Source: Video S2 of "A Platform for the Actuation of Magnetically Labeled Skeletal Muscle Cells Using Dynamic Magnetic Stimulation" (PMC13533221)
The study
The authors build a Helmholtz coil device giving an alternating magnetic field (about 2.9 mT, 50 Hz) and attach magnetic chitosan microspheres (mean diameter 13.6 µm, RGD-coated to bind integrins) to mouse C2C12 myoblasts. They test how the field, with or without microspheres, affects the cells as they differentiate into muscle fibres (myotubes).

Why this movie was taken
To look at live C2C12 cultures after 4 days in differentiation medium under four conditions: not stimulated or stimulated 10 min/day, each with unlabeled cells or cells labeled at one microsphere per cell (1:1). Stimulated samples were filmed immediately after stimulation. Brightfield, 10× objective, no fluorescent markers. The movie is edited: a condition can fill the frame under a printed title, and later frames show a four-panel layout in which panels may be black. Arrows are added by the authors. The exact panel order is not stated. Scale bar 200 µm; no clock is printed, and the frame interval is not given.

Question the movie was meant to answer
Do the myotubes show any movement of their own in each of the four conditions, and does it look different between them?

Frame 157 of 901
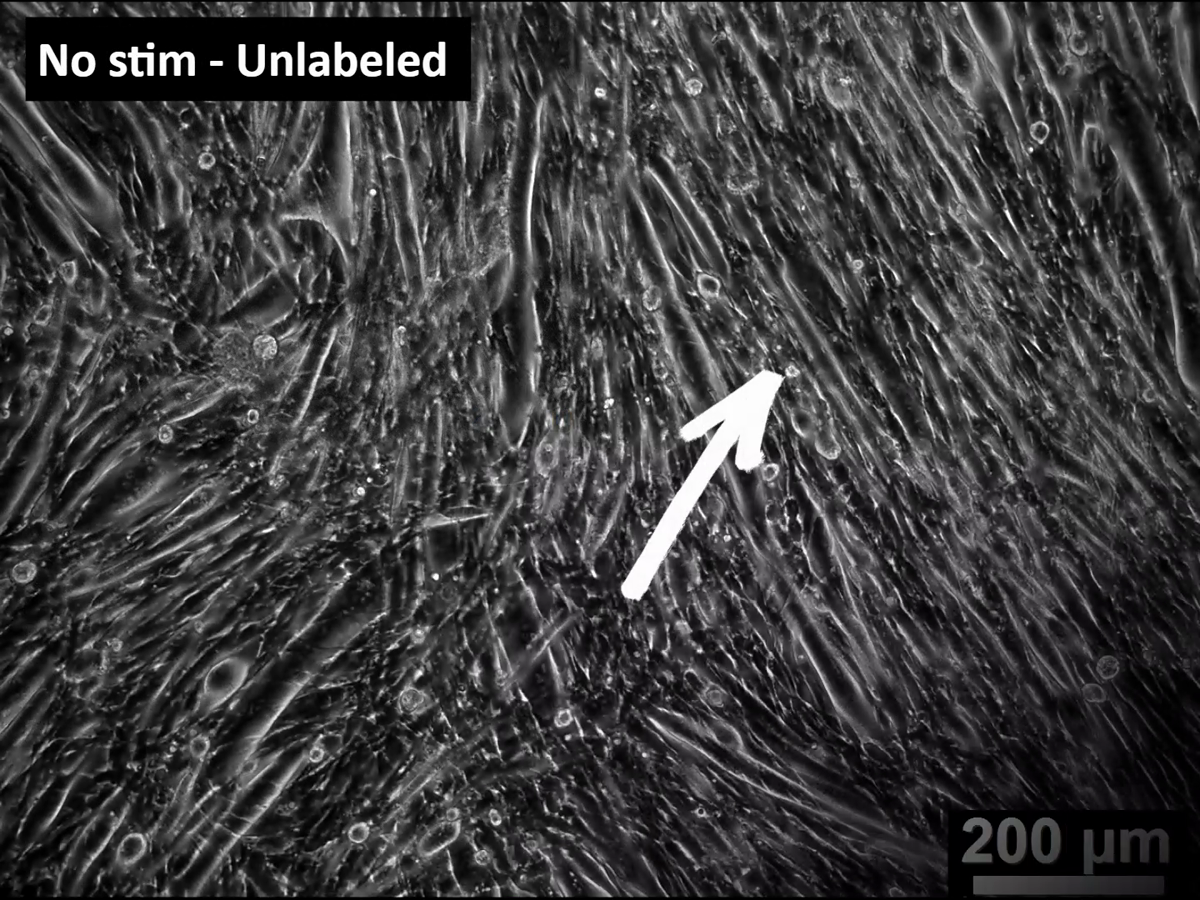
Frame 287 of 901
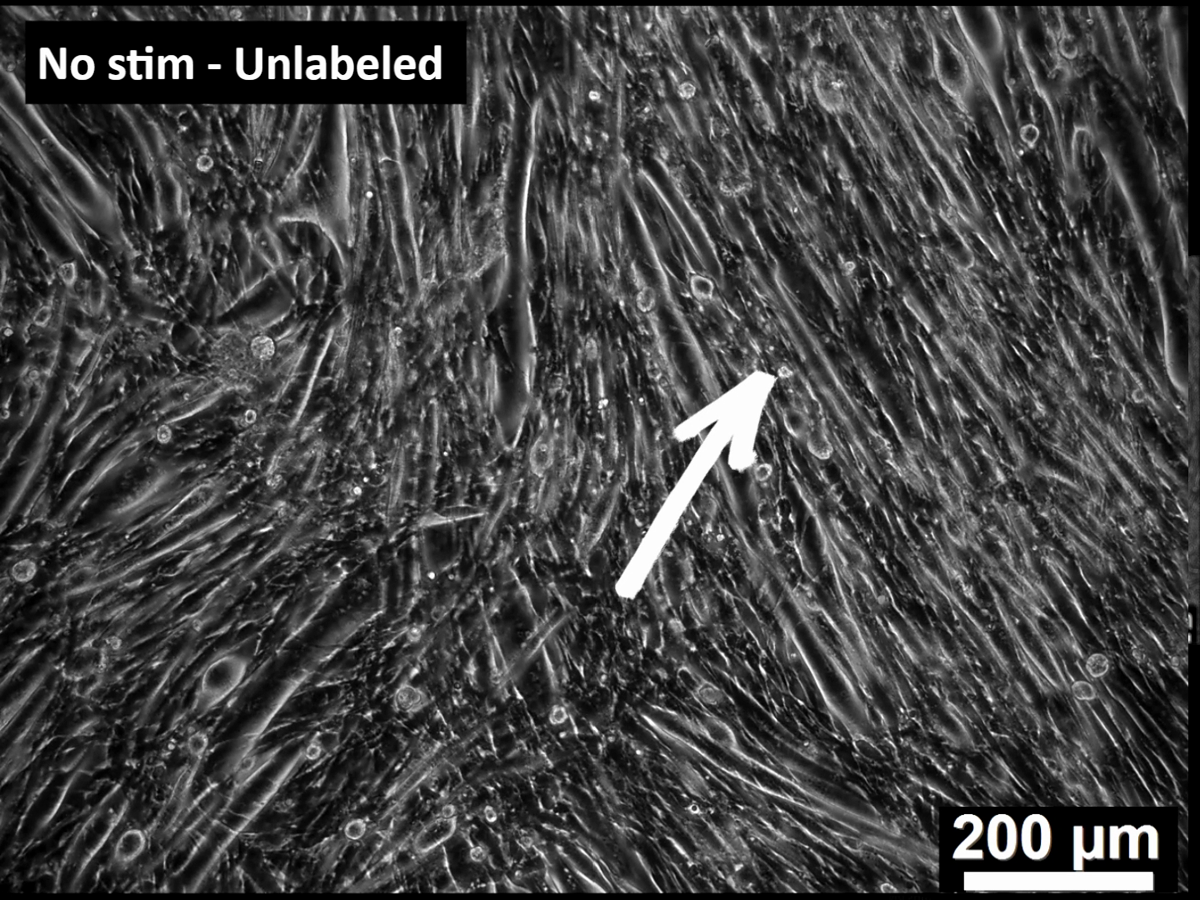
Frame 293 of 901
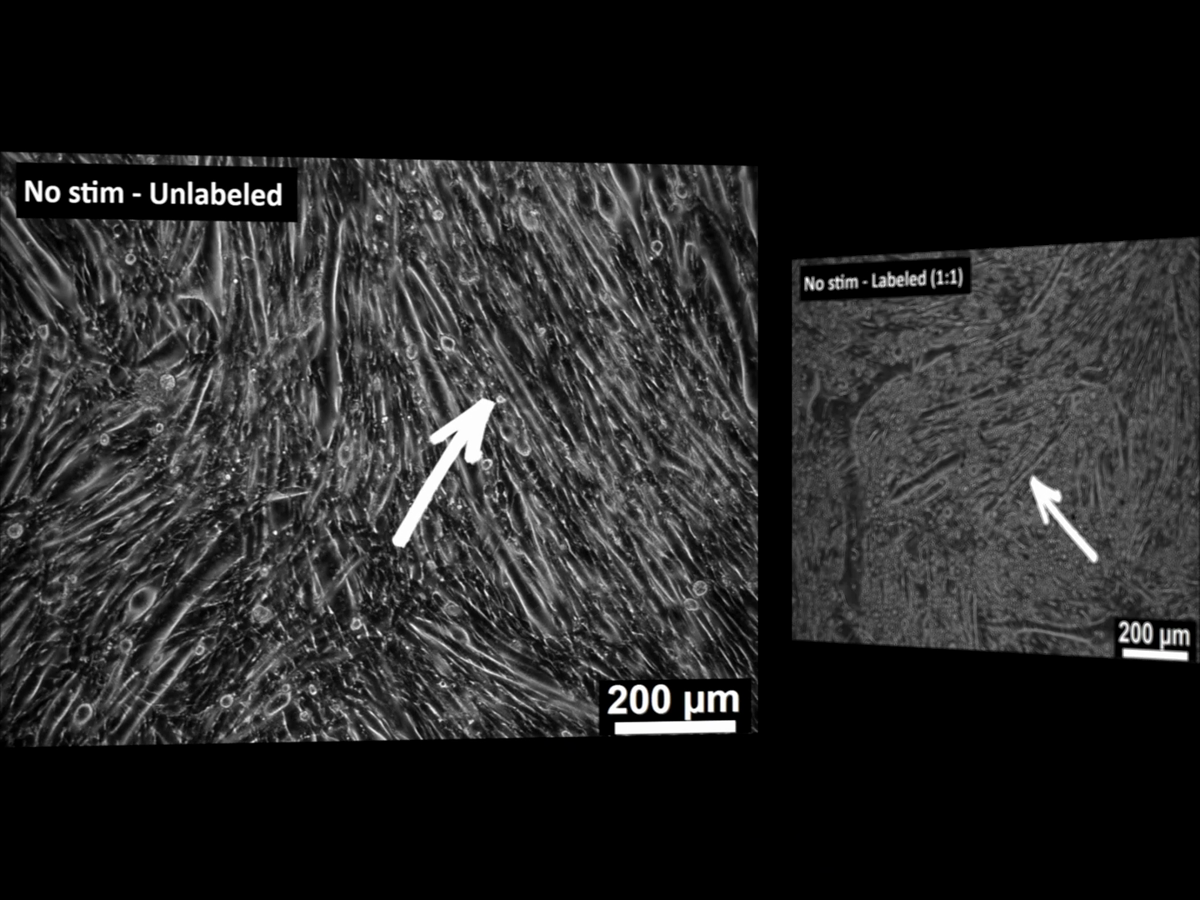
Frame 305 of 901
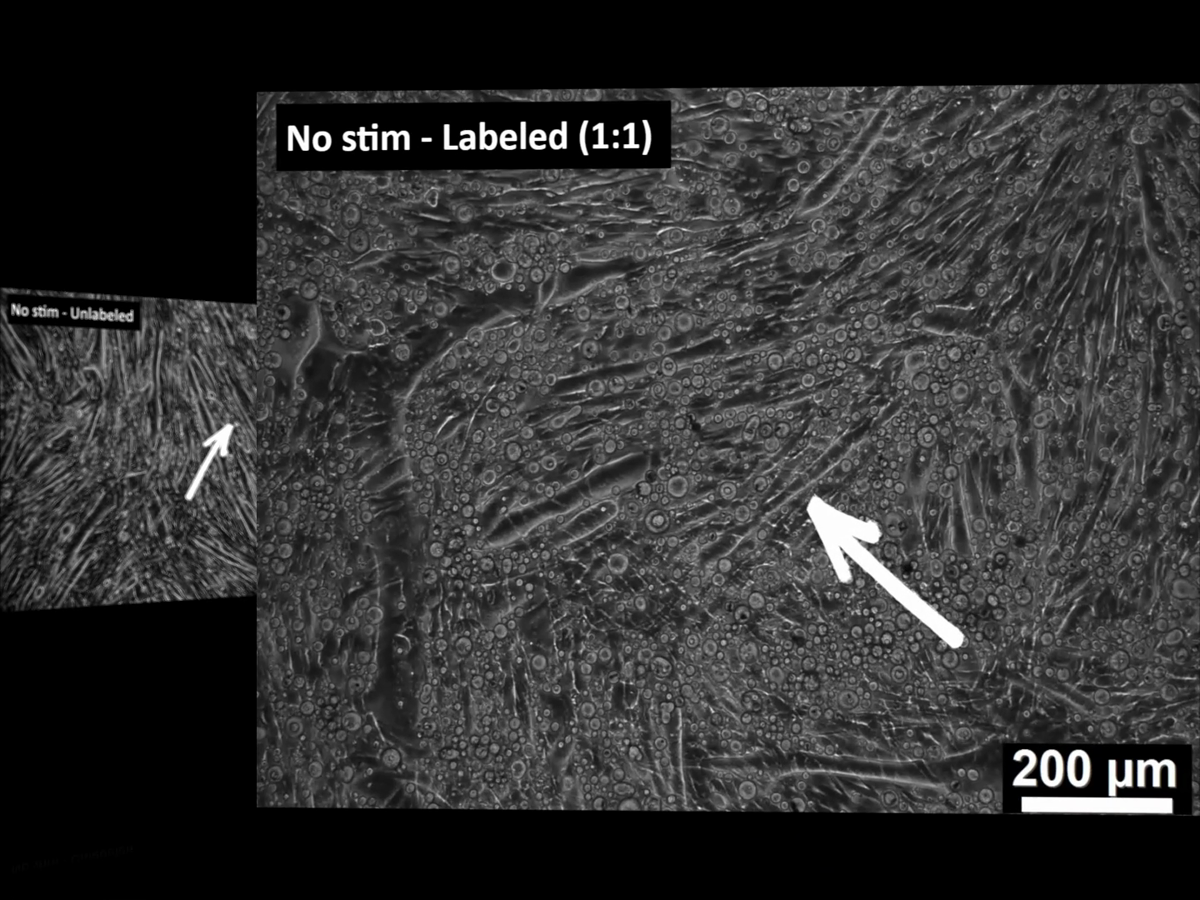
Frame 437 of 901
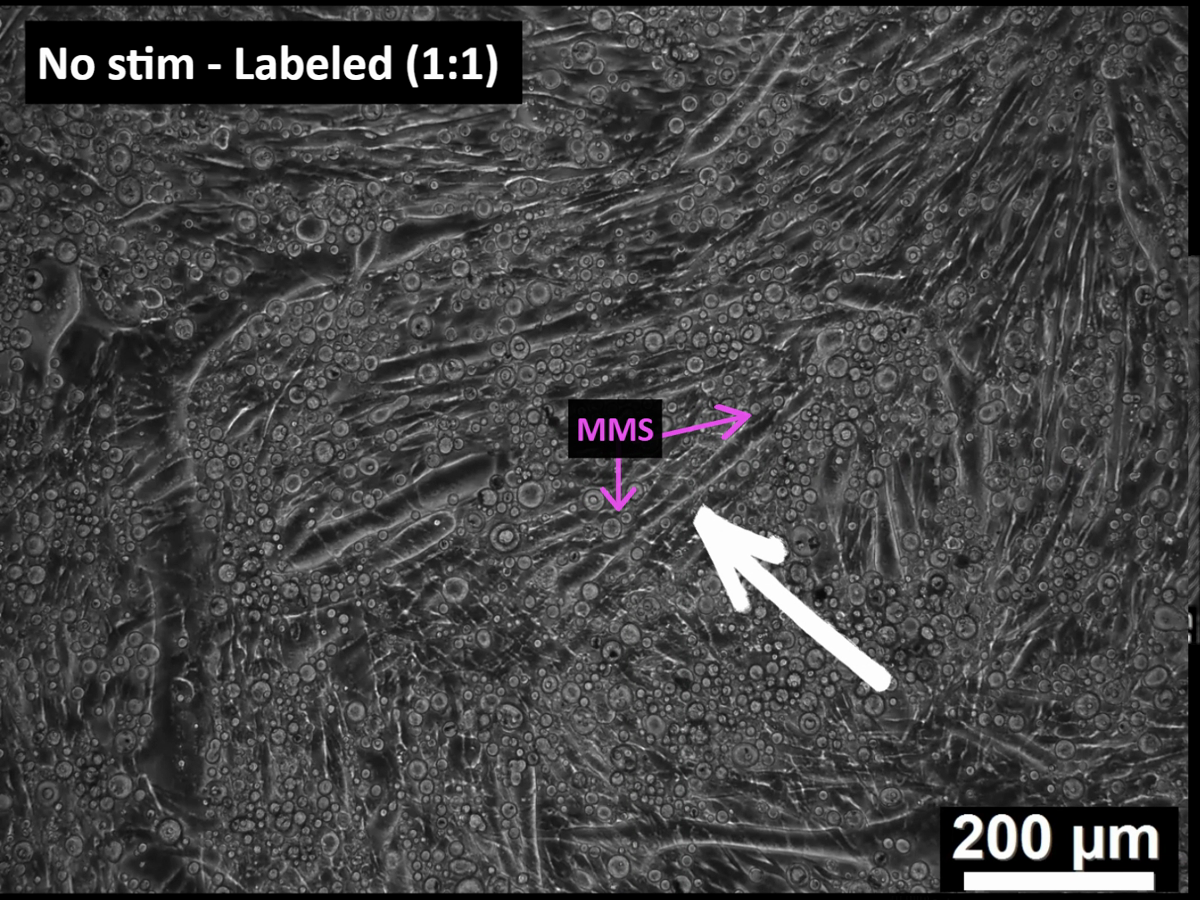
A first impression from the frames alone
Extent of beating differs more than tenfold while the beat interval barely changes. Measured in the movie: about 1% or less of each unstimulated layer moves by more than 0.5 µm, against about 15% and 17% of the field-exposed layers. The beat intervals stay within about 15-20 frames. Inference: if the difference is real, the field may change how many tubes are recruited, coupled or mature, and leave the pacemaking rate almost alone. Labeling changes the extent little, so the effect would not need microspheres, which is unexpected for a platform built on magnetic labels. Only one author-chosen view per condition exists, and passive drag inflates the moving area.

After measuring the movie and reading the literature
Field-exposed muscle sheets beat wider, as one unit
In one author-chosen view per culture, the two muscle cultures given a daily magnetic field twitch over an area about 12 to 20 times larger than the two untreated ones, and all the twitching in a view follows one shared beat, but with one view each the movie cannot show that the field caused this.

What cannot be tested here comes first. There is one author-chosen view per condition, no replicate, no sham coil and no signal that separates a firing tube from a towed one. Cause and mechanism are therefore open.

C2C12 myotubes maturing in a dish can twitch by themselves. Video S2 shows four cultures, two given a daily magnetic field and two not. The first reader saw a far larger moving area in the exposed layers and nearly the same beat interval.

The area difference is seen in 2 of 2 exposed against 2 of 2 unexposed views. Motion above 0.5 µm covers about 1.5% of each unexposed view and 20% of each exposed view; beat-locked motion gives 0.85%, 1.5%, 18% and 17%. Computer-added displacement is recovered equally in all four textures, and the small panels agree.

The interval claim does not hold up well. The labeled pair differs by a third, 14.7 against 19.7 frames, without overlap. The unlabeled exposed clip is panned, and its few still beats are uneven.

Each view also keeps one time. In the labeled exposed layer, 24 of 24 sites over about a millimetre share six unevenly spaced beats, and 46 of 5,420 active blocks depart from that clock. The unlabeled exposed layer behaves alike over fewer beats. Islands of motion on the same clock are separated by almost still tissue, which argues against towing alone, although motion fades slowly with distance in the unlabeled exposed view and towing must inflate its area. So this looks like one connected network per view, and not many tubes recruited at a fixed rate. Each interval is then a single measurement.

Is the field responsible? View choice may suffice. Bead load differs visibly between labeled views. Exposed samples came straight from near warm coils (medium up to 34 °C), while controls stood at room temperature; yet the labeled exposed layer is the slowest, which speaks against simple warming. More fusion is a fair account for unlabeled cells (56% to 71%), but not for labeled ones, where only 2 min/day gave a significant rise.

The paper uses the movie only to say that contraction persists; its figure images could not be opened. An effect without microspheres is already in its fusion data. Millimetre synchrony is known in primary myotubes (PMC6190753; PMC5095645), and 50 Hz fields speeding C2C12 myogenesis is known (PMC5457768). What is left is a C2C12 example, with an unreplicated contrast in extent.

Decisive: random blinded fields in replicate wells, temperature-matched sham coils, calcium imaging and a gap-junction blocker.

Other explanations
(1) Real field effect on network size or coupling, without need of microspheres (about 0.2). For: 2 of 2 exposed views; unlabeled fusion index up; PMC5457768 reports faster C2C12 myogenesis in 50 Hz fields with gap junctions proposed. Against: n = 1 view each; labeled 10 min/day has no reported significant fusion rise.

(2) Acute state at filming, chiefly temperature or handling (about 0.15). For: exposed samples filmed immediately after stimulation; coils pre-run 30 min, wire to 62 °C, medium reported never above 34 °C; controls kept at room temperature for the same time. Against: a warmer sample would be expected to beat faster (inference), yet stim-labeled is slowest. Temperature at filming was not found in the passages read.

(3) Drag from one or two strong tubes as the whole account (about 0.05). Around the single no-stim-labeled line, motion falls from 0.35 µm at 20-40 µm to 0.06 µm at 80-120 µm, so drag reaches only tens of µm there. Against my reading: in stim-unlabeled, motion falls more slowly (0.25 µm at 40-80, 0.16 µm at 120-200 µm), so drag or weak shortening inflates that area and the two were not separated.

(4) Analysis or video artefact: rejected.

(5) Unequal bead load: the no-stim labeled view looks far more crowded with beads than the stim-labeled view (by eye, not counted), so 'labeling changes the extent little' is not a matched comparison. It cannot explain the unlabeled pair.

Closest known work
Nearest: PMC6190753 (opened). Primary mouse myotubes on an electrode array go from random firing to synchrony across the whole chip with time, in all 9 cultures. Same: millimetre-scale single clock. Differs: primary cells, weeks, electrical readout, no field.

PMC5095645 (opened): rat myotubes fire in apparent synchrony over 0.8 x 0.8 mm, proposed to be electrically connected by incomplete fusion. No field.

PMC5457768 (opened): 50 Hz, 0.1-1 mT fields speed C2C12 myogenesis without particles; connexin 43 and dye transfer examined. No contraction mapping in the passages read.

PMC10640616 (opened): C2C12 described as having negligible spontaneous activity, with imperfect synchrony when paced by light. Contrast.

PMC13533221 (source, opened): same movie, fusion and genes only.

PMC3534077, PMC4650824: abstracts only; evoked or trained contraction.

LEFT AS NEW: a spontaneous single clock across about 1 mm in C2C12 at day 4, and the unreplicated contrast in its extent between exposed and unexposed views.

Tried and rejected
Looped or replayed beats (slow drift runs through them). Lower sensitivity in unstimulated textures. Stage shake as the source (0.1 px or less in three clips; a drift of about 0.4 px in stim-unlabeled was removed). A second pacemaker in the stim-labeled view (46 of 5,420 active blocks off the common clock). In the unstimulated views 123 of 408 and 33 of 444 moving blocks are off the clock; at least some show slow non-beating drift, so raw no-stim areas slightly overstate beating. Travelling wave (plane fit R2 0.25 and 0.01; limited by 2-frame sampling). Tracking beats through the stage pan (residuals too large). Rate in Hz not claimed: recording speed is not stated.

